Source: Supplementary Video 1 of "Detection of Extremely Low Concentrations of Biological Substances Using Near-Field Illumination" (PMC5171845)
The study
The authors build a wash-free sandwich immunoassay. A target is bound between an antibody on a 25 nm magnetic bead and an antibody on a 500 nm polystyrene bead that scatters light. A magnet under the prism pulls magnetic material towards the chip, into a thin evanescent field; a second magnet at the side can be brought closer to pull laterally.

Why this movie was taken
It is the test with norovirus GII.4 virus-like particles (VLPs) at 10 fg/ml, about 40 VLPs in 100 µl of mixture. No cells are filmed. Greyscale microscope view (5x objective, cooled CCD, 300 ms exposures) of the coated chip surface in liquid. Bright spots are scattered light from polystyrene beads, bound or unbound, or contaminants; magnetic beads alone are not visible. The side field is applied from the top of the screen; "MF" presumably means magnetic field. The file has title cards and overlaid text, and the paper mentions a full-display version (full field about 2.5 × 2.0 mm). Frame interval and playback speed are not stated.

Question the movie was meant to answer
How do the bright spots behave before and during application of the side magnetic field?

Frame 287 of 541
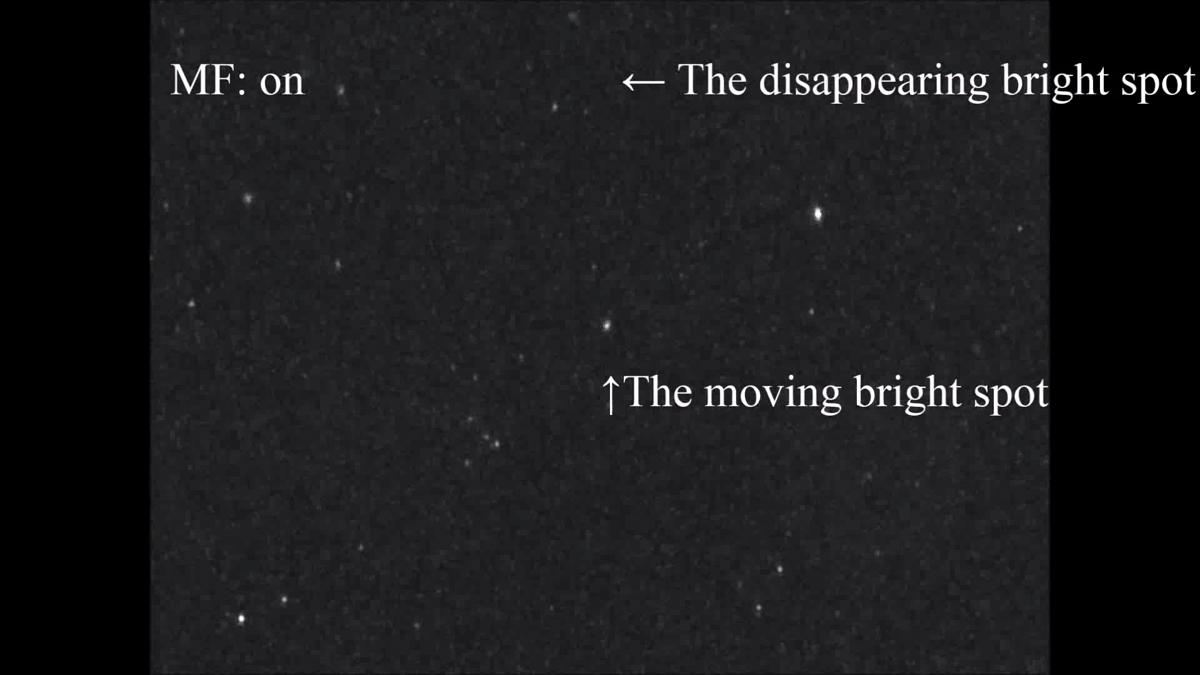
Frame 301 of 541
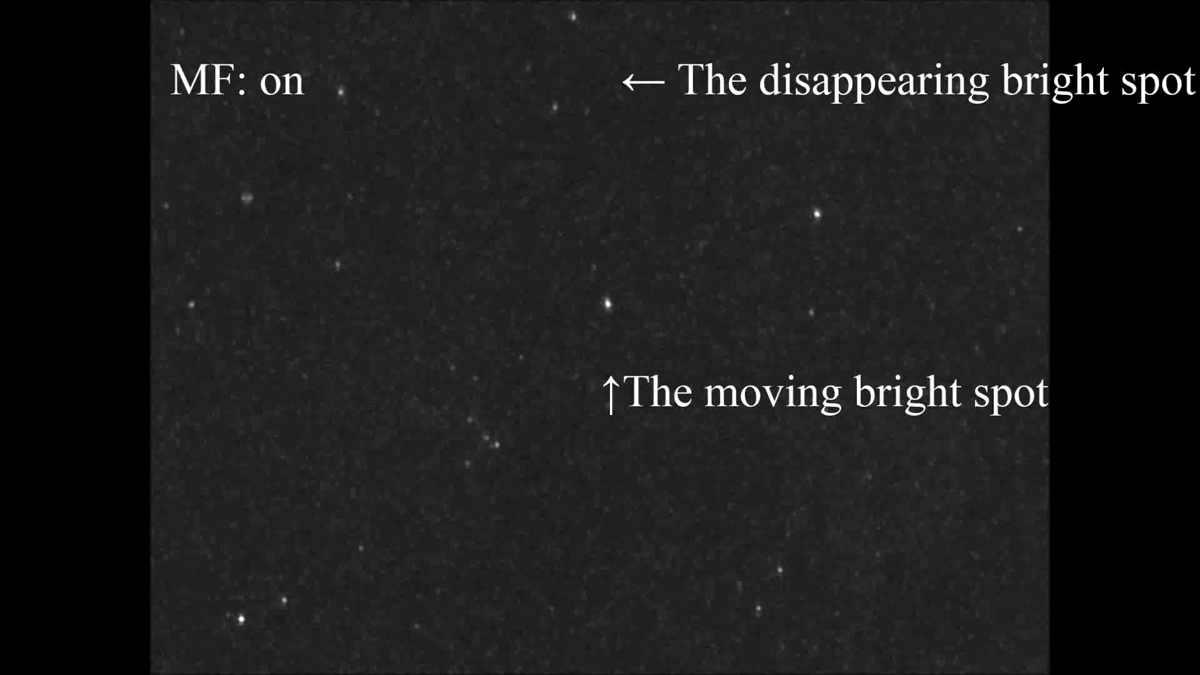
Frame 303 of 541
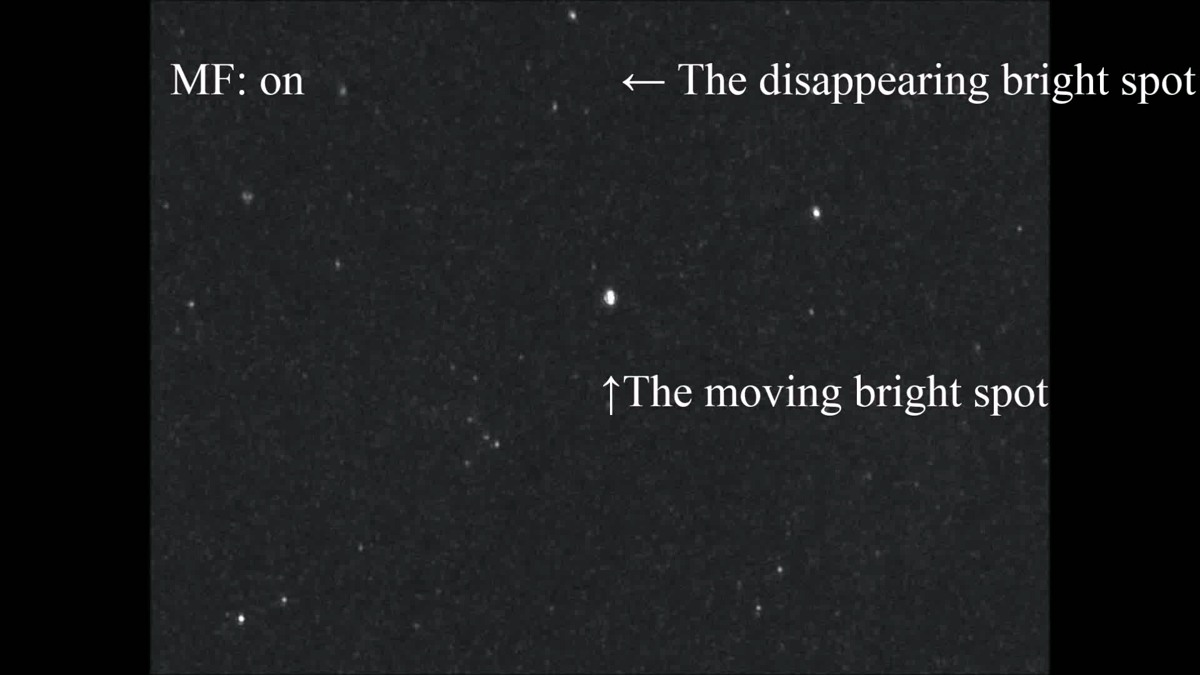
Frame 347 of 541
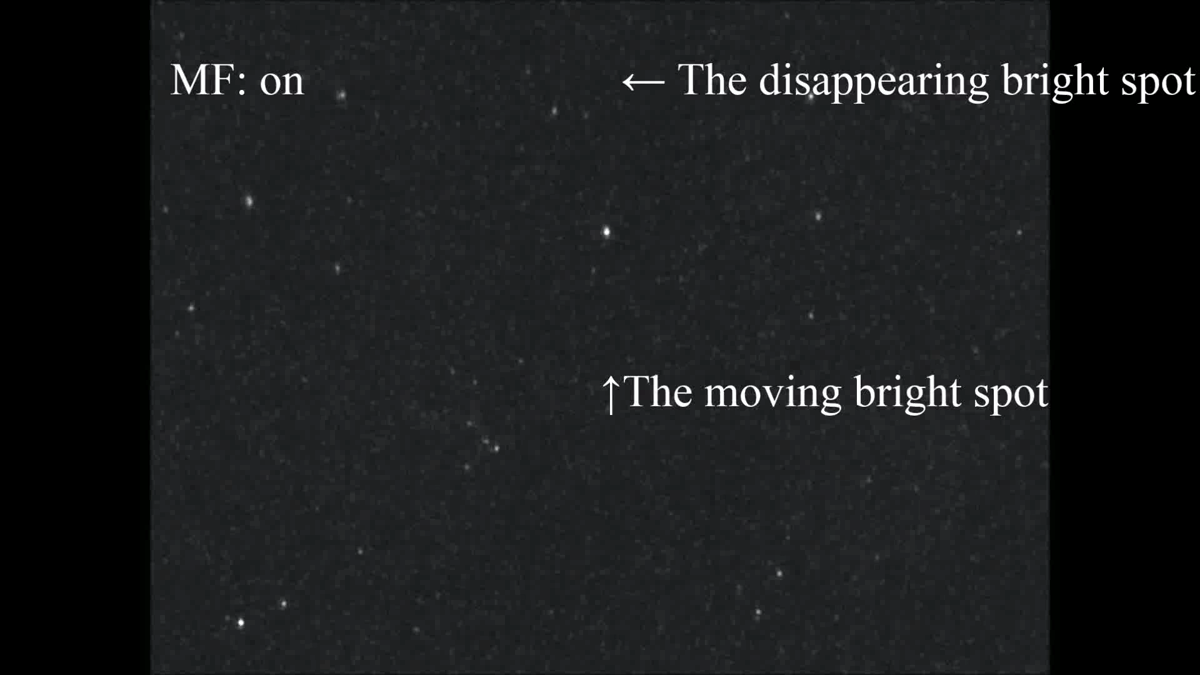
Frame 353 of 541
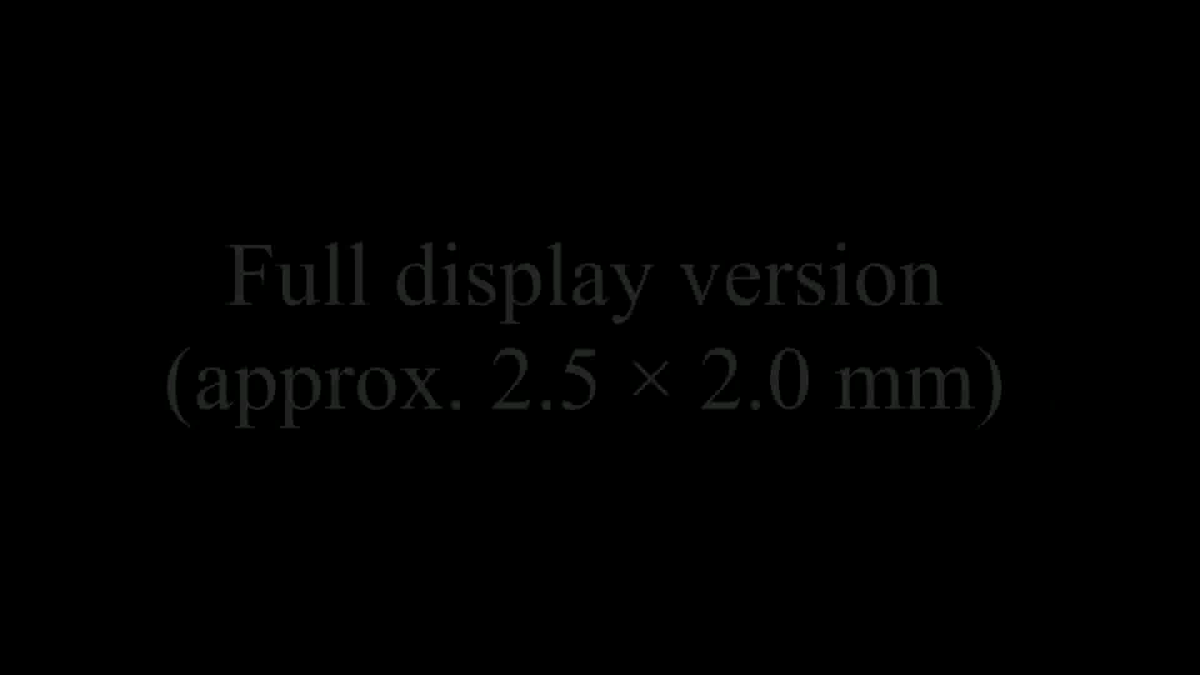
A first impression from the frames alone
One particle wanders while the field is labelled off, then runs almost straight toward the magnet among stationary neighbours. Seen: with the field labelled off the particle wanders within about 3 µm. It then advances about 70 µm in steps of about 3-5 µm per picture once the label reads on, while neighbours shift together by only 1-2 µm. This is the expected signature of polystyrene coupled to magnetic material and separates it from flow and diffusion. Inference: if pictures follow each other at no less than the 300 ms exposure, the speed is at most about 13 µm/s. Stokes drag on a lone 500 nm bead far from the wall would then be no more than about 0.06 pN; a nearby wall raises this. That would let the number of 25 nm beads be estimated if the field gradient were known. A VLP bridge is not shown.

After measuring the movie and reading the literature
Marked bead runs toward the side magnet
One marked bright speck jitters in place and then travels about 60-70 µm almost straight toward a magnet while its neighbours stay put. The authors report this themselves, and although the speed hints at a clump of several magnetic beads, the movie cannot prove that.

What cannot be tested comes first: no virus-free, mismatched-antibody or non-magnetic film is supplied and the field gradient is not given. Virus specificity and bead number are therefore out of reach, and magnetic coupling is tested only indirectly.

The observation is real for one particle in one experiment. With the side field off it wanders within about 1 × 3 µm. It then runs 58 µm toward the magnet over 17 pictures with almost no sideways motion (straightness 0.987). The total is about 64 µm in the enlarged view and 71 µm in the full view. Ten stuck spots share shifts of at most 1.6 µm. Of 169 full-view spots, 136 could be tracked; the median moved 0.5 µm and five moved more than 5 µm. One of the five is this particle; the other four moved 5.5-8.6 µm in mixed directions and were not checked further. A second labelled spot moved the same way about four times less far.

The motion starts a few pictures before the label reads 'on', with a small image shift. Around frame 337 the particle stops and loses its jitter while the label still reads 'on', together with a jolt of the image. I first took this for a held picture, but a neighbouring spot keeps changing. Field removal or sticking could explain it.

The paper already reports the run. Its text describes it, Fig. 3 shows this particle at 0, 9 and 17 s, and the legend of Video 1 calls the earlier jitter Brownian. The finding is the intended result of the movie.

Magnetic pull remains the likely cause, less firmly than I first wrote. Video 2's aggregate moves up in 3 of 3 upper-magnet episodes, but in 2 of 2 lower-magnet episodes it moves no faster downward than with the field off, so reversal is not demonstrated. Still neighbours do not exclude flow, because adsorbed spots cannot drift with liquid.

Fig. 3 gives a rough clock: 3.4-4.1 µm/s, about a third of the reader's ceiling. Drag on a lone 500 nm bead would then be about 0.018 pN, and step scatter suggests up to 0.1-0.2 pN. One 25 nm bead should feel about 1e-4 to 4e-4 pN at 30-100 T/m, implying about 50-160 beads, or about 16 at 300 T/m. This favours an aggregate for this particle, as the authors allow, but it is order-of-magnitude inference from one fast mover. The useful next tests are blank films, non-magnetic tracer beads and a gradient map.

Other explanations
1. One MB-VLP-PSB complex as drawn in Fig. 1b (about 25%). For: the assay design and the reported zero movers without VLPs. Against: estimated one-bead force is tens to hundreds of times too small, with the gradient unmeasured.

2. Aggregate not bridged by VLPs, or a magnetic contaminant (about 25%, overlaps the best explanation). For: nominal bead numbers predict only about 0.003 magnetic beads per polystyrene bead by diffusion in 15 min, so simple assembly looks rare. Against: the paper's VLP-free result, and pre-concentration by the prism magnet, which the estimate ignores.

3. Flow set up by moving the magnet or cell (about 8%). For: stuck spots cannot report flow; two wiggling spots that stayed look tethered; Video 2 shows drift with the field off and no clear reversal; onset and stop both coincide with image jolts. Against: steady speed for roughly 15 s, two movers at 4-fold different distances in one field, and upward motion in 3 of 3 upper-magnet episodes.

4. Drift or editing artefact (<1%). The shared shift is at most 1.6 µm and was subtracted.

5. Diffusion alone (<1%): 1.9 µm expected, 58 µm seen.

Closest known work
Nearest: PMC5171845 (opened), the source paper: same particle, same motion, same interpretation. What is left as new is only a rough speed, drag and bead-number estimate.

PMC1785374 (passages read): same Stokes-force logic for iron-oxide nanoparticles and NdFeB magnets; 5.04e-16 N for the in-vitro model using 50-130 nm aggregates, well below the roughly 1.8e-14 N inferred here. Different system and no bead tracking on a sensor.

PMC8946034 (passages read): review saying kT/m gradients are needed to direct weak nano-objects; quotes 30-40 T/m in one experiment.

PMC12239069 and PMC6116255: titles and openings only, not opened; magnetophoresis of capsules loaded with many nanoparticles, and field-induced aggregation of about 27 nm particles.

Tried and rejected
My own earlier claim that frames 338-349 are a held picture: rejected, since a wiggling spot changes across them while the mover stays still.

My earlier statement that Video 2's aggregate turns back with the lower magnet: weakened. Its motion then is no faster than with the field off. An intermediate label reading had merged 'lower' with 'off' and was replaced.

Drift and diffusion: rejected.

First full-view census: contaminated by overlay text, redone with text masked. A left-mover seed locked on its arrow and was replaced. The nearby reference for it in a check was found in only some frames and sat on the edge of its search box, so only the left mover's absolute positions are used; they show the same 5-6 px.

Video 3: automatic search mostly returned the drawn arrow.

Brightness as proof of aggregation: rejected as ambiguous.

Searches for bead counting by magnetophoresis on such a sensor found nothing closer.

